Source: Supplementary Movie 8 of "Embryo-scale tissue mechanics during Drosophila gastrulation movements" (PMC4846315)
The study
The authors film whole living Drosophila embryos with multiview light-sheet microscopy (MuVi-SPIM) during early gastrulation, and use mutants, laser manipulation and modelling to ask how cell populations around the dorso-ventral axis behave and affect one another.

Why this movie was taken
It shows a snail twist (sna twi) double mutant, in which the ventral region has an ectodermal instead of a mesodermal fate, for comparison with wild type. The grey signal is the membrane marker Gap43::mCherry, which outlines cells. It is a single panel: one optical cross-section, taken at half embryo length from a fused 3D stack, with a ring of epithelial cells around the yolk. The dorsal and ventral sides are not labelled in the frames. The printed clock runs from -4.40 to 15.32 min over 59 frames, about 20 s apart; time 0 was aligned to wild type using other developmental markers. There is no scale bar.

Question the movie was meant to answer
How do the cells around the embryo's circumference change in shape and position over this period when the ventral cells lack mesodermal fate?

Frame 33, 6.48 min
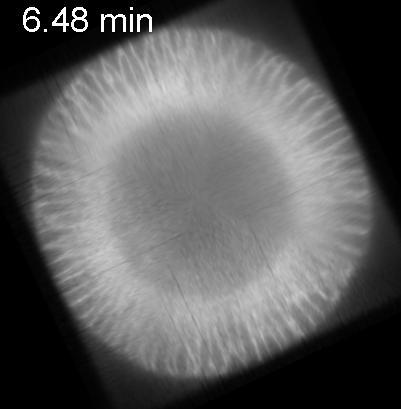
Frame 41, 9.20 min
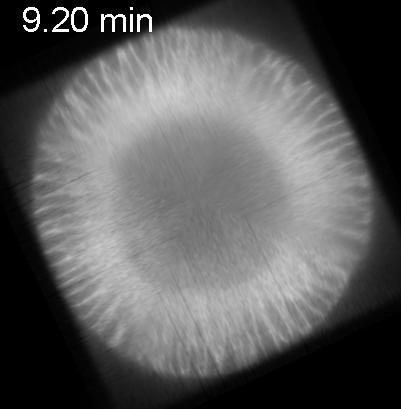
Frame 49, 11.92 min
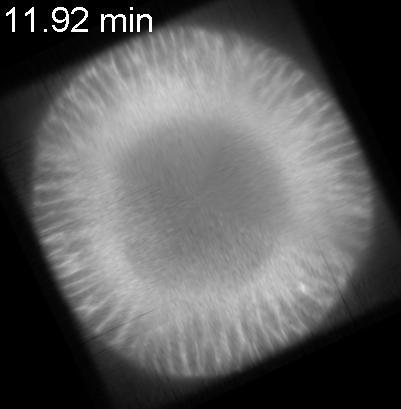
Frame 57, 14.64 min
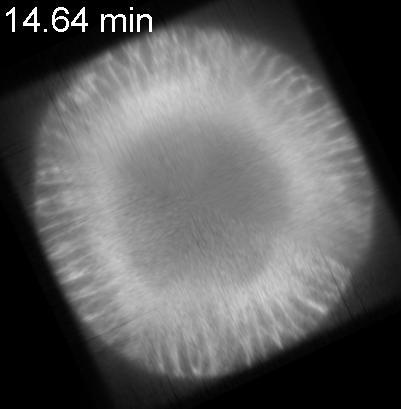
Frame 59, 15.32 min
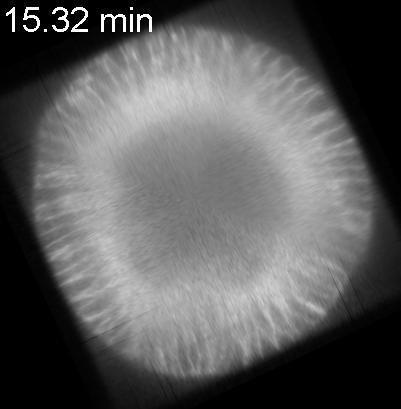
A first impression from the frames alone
The dorsal arc widens without thinning while the ventral arc narrows without lengthening. Seen: the flanks converge on the probable ventral pole without a furrow. By earlier measurements the dorsal arc widens by about a quarter and the ventral arc narrows by about a fifth, while cell height stays level after about 11.92 min. Inference: the dorsal sector gains cross-sectional area and the ventral sector loses it, so tissue is probably redistributed along the long axis in opposite senses on the two sides. Established: germband extension lengthens ventral and lateral tissue along the long axis and carries the posterior midgut forward over the dorsal side. Dorsal cells may therefore be shortened along the long axis and widened around the circumference. Dorsal tissue could then help push the flanks ventrally, rather than only being stretched by them. A ventral pull with inflow of dorsal cells fits this single section equally well.

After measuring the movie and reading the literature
Furrowless embryo's back widens without getting thinner
In one fly embryo that cannot make a ventral furrow, the cells on the back spread by about a fifth around the circumference without thinning, as expected if they are shortened head-to-tail in the way the authors already describe for normal embryos.

An embryo without sna and twi makes no furrow, yet its flanks drift ventrally. The first reader proposed that the dorsal arc widens without thinning while the ventral arc narrows without lengthening, so that tissue moves along the long axis in opposite senses, and that dorsal tissue may push.

What cannot be tested comes first: this is one embryo in one section, with no view of the long axis and no force measurement.

The dorsal half holds. The arc widens 20-25% between frames 33 and 59, in 10 of 10 sub-arcs, against a noise SD of 1.5%. Widening extends deep into the cells, height is level from frame 41, and section area rises about 15%. The ventral half is overstated: the arc narrows 10-13%, one of 10 sub-arcs widens, and cells lengthen 10-13%, so area falls only 5-7%, nearly all after frame 49. The flanks narrow at the apex only.

Extra dorsal area at conserved volume implies long-axis shortening or inflow. Wild-type Movie 1 shows the missing axis: dorsal tissue is stretched 27% around the circumference and shortened 20% along the axis. In sna twi the midgut still advances within this period. With matched sectors, dorsal widening at 15.3 min is 31-36% in wild type, 20-26% in sna twi and 6-9% in bnt, which has a furrow but no midgut movement. That suggests movement along the axis matters more than the furrow at this clock time, but with one embryo each. Against it, bnt later widens 21-44%, and wild type exceeds sna twi, so furrow or lateral pull also contributes.

The push is not supported. Dorsal cells lack Myo-II clusters and their actin meshwork shows no recoil at gastrulation onset. A pull on soft dorsal cells fits the kinematics equally well.

Most of this is ordinary. The Fig 6 legend of the source paper says that real dorsal cells do not lose height and compensate for widening by shortening along the long axis. Fig 4a shows the sna twi dorsal interval widening. Later work describes the same dorsal deformation during germband extension in wild type (PMC11658770) and slower germband flow in twist embryos (PMC5843464). What is left is a measurement of a known deformation in a furrowless genotype. The next step would be dorsal long-axis strain in sna twi surface projections, with and without torso-like.

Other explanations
1. Lateral or ventral pull stretching passive, soft dorsal cells, with AP shortening or inflow supplying volume. Same kinematics, opposite force. For: bnt widens late without midgut movement, ventral pull tears tissue off fixation lines, soft dorsal cells. Not measured in this movie. About 60% as force origin; compatible with the best explanation.
2. Bulkier or taller cells slide into the section. Wild-type dorsal tissue moves about 4-6 px anteriorly at mid-length, so exchange is likely; cannot be excluded in sna twi. 10-15% as main cause.
3. Continuing cellularisation adds area: explains height rise to about frame 41, not widening at level height. 5%.
4. Apical fanning only: rejected on the dorsal side, but true of the flanks.
5. Drift, rotation or splice: null SD 1.5%, jump removed 19.6%. Under 3%.
6. Blurred basal edge hides thinning: compensation for 20% widening needs about 17% (15 px) height loss; both edge definitions see a few per cent at most. 5%.

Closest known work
Nearest: PMC4846315 (source, opened): dorsal widening compensated by AP shortening rather than height loss, Fig 6 legend; sna twi flank drift and kymograph. Left as new: sector width, height and area numbers in one sna twi embryo, and the matched three-genotype comparison.
PMC11658770 (opened, passages): dorsal ectoderm contracts along AP and extends along DV during germband extension, germband the reverse; wild type.
PMC5843464 (opened, passages): slower germband flow in twist, areal incompressibility, bnt lacks complex late flow.
PMC9672098 (opened, passages): reduced flow in twist; dorsal stretching linked to the furrow.
PMC4636290 (opened, passages): endoderm-driven AP elongation persists in twist.
PMC11081494 (opened, passages): DV stretching of germband virtually abolished in twist; dorsal side not followed in what I read.
PMC9081377 (opening of abstract only): lateral ectoderm role in invagination.

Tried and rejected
Apical-only fanning. Frame 42-43 jump, sector edges, tracking noise. Unequal sectors between genotypes: rerun with matched sectors, ordering unchanged. Wild-type and bnt section heights discarded: the edge finder hit its limit and yolk is bright in bnt. Movie 1 strain at the furrow discarded because cells leave the surface. Ventral ridge count (21 to 14, scatter 13-21) too noisy to claim cell exit.

